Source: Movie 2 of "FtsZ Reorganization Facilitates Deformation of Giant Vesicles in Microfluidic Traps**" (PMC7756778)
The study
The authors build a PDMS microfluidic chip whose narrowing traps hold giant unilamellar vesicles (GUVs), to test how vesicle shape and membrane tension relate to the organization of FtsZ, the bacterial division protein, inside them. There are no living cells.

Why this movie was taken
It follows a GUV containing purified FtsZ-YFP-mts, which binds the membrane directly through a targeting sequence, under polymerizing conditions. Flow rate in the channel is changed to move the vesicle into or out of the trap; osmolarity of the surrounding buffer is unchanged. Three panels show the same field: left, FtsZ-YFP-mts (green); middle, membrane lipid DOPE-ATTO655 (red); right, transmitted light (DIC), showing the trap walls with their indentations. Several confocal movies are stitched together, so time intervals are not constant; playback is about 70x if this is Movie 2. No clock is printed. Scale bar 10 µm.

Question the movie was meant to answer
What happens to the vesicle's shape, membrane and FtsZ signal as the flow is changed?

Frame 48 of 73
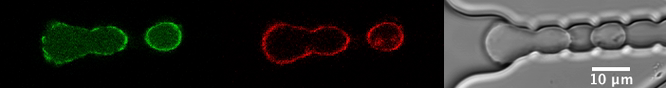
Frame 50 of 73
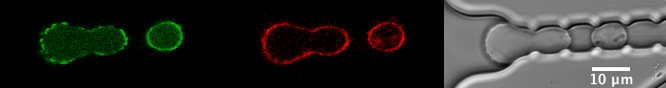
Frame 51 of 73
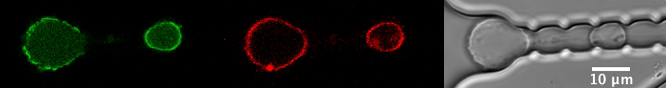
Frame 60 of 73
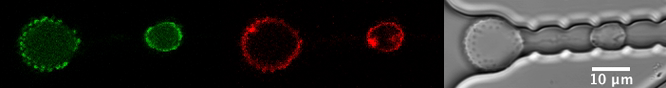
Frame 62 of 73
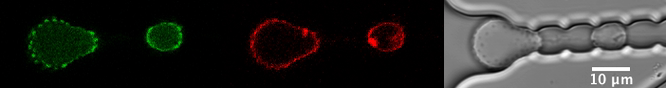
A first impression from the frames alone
Beads keep sharpening into a near-regular row, about 2 µm apart, while the outline barely changes. Seen: after release the length and width stay near 16 and 14 µm, but FtsZ goes from short arcs (51-52) to separate beads around most of the rim (58-60). Lipid becomes knobbly and transmitted-light dots multiply. Inference: there may be a slow step after the mechanical release, such as filaments closing into small rings or selecting a preferred bulge size. The regular spacing suggests a length scale set by filament curvature, membrane tension or crowding. A join or focus shift near frames 57-58 may exaggerate the last sharpening.

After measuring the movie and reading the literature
FtsZ arcs become beads after vesicle release
After one squeezed artificial vesicle is let out of its trap, the bacterial division protein on its rim changes from arcs to separate dots over several frames, as the paper already describes; that this happens after the outline has settled is seen weakly in one release only, and the dots are not measurably more evenly spaced than chance.

The test that would settle this, an unstitched z-stack series after release, does not exist, and the tests I could run partly go against the finding. In the unbroken frames 51-57 the FtsZ bead signal, measured without dividing by brightness, does not rise significantly (rho 0.57, p 0.18), nor does the bead count (p 0.66). Over frames 51-61 the normalised signal follows focus as closely as time (0.83 against 0.82). Most of the gain in bead number comes across a join at frames 57/58, where protein brightness, transmitted background and wall sharpness step together. After the join nothing further sharpens.

What is seen is more modest. While area stays at 196-201 µm2, long arcs give way to short ones: the share of lit rim in arcs over 3 µm drops from about 0.6-0.7 to 0-0.4, partly before the join (rho -0.79, p 0.036). The outline still rounds slightly meanwhile. The clearest case is the same vesicle's second release, frames 20-27: the bead signal doubles (rho 0.98) and this survives allowance for far-wall sharpness. There, though, the outline is changing, so it does not show a step after shape has settled. The first release shows no trend. So arcs sharpen to beads in two of three releases of this vesicle, and at near-constant outline in one of three, weakly. In the other movies no gradual sharpening is seen in any of six held releases (two in Movie 1, four short ones in Movie 3), though Movie 1 does end with rings and beads.

The regular spacing is not supported. Beads lie 2.6-3.2 µm apart with a coefficient of variation near 0.39; random spots through the same detector give about 3.0 µm and 0.43-0.45, regular rows 0.17-0.28.

The best explanation is the one in the source paper: on loss of tension, filaments become rings in small cones within about a minute. Its Fig S9 shows equally clear equatorial beads with bottom-plane rings in another vesicle, and Fig S11 shows none when FtsZ lacks its membrane anchor. Rings about 1 µm wide are known on flat membranes, and cones on deflated vesicles. Whether ring formation lags behind shape, or follows slow loss of remaining tension, or merely drifts into focus, cannot be told from this movie. Mechanism is untested. Little is new.

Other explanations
(1) Focus or plane change explains the whole of 51-60: about 20%. For: wall sharpness tracks the bead signal (0.83), step at the join, neighbouring small vesicle's area falls 81 to 76.5 µm2 and its modulation rises 4 to 20 over 51-58. Against: large vesicle's area constant, arcs shorten before the join, release 20-27 beads with far-wall sharpness 12.6-12.9. (2) A selected spacing set by curvature, tension or crowding: about 5%. For: looks even by eye, CV slightly below the random mean. Against: within the random range, above the regular controls. (3) Slow loss of residual tension that the filaments follow passively: compatible with the slight continued rounding in 51-57; not separable from a slow filament step. (4) Bleaching or dimming making gaps: rim mean falls 96 to 82 over 51-58, which inflates normalised signals; unlikely to create arcs-to-beads by itself.

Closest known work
PMC7756778 (source, opened): the same transition in the same system with about one-minute relaxation; all that is left as new is whether beading outlasts the shape change, which is weak here. PMC8175707 (passages opened): FtsZ-YFP-mts rings outside GUVs make inward cones after 20-30 min of deflation; outside and osmotic rather than inside and flow-driven. PMC5979038 (passages opened): rings average 0.94-0.98 µm on flat membranes, set by surface density; no vesicle. PMC7527988 (abstract only): FtsA-FtsZ rings in liposomes make necks and buds.

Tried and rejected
Regular 2 µm spacing: not distinguishable from random spots. Rim autocorrelation: no consistent lag. Lipid modulation as independent proof of bulging: too noisy. Unnormalised and left-rim-only signal in 51-57: not significant. Separating focus from time by partial correlation in 51-61: inconclusive. Gradual sharpening in Movies 1 and 3: absent in 0 of 6 releases tested showing it; Movie 1 95-98 even falls in modulation, 32 to 16. Could not be run: z-stack, tension reading, absolute timing in the stitched movie.

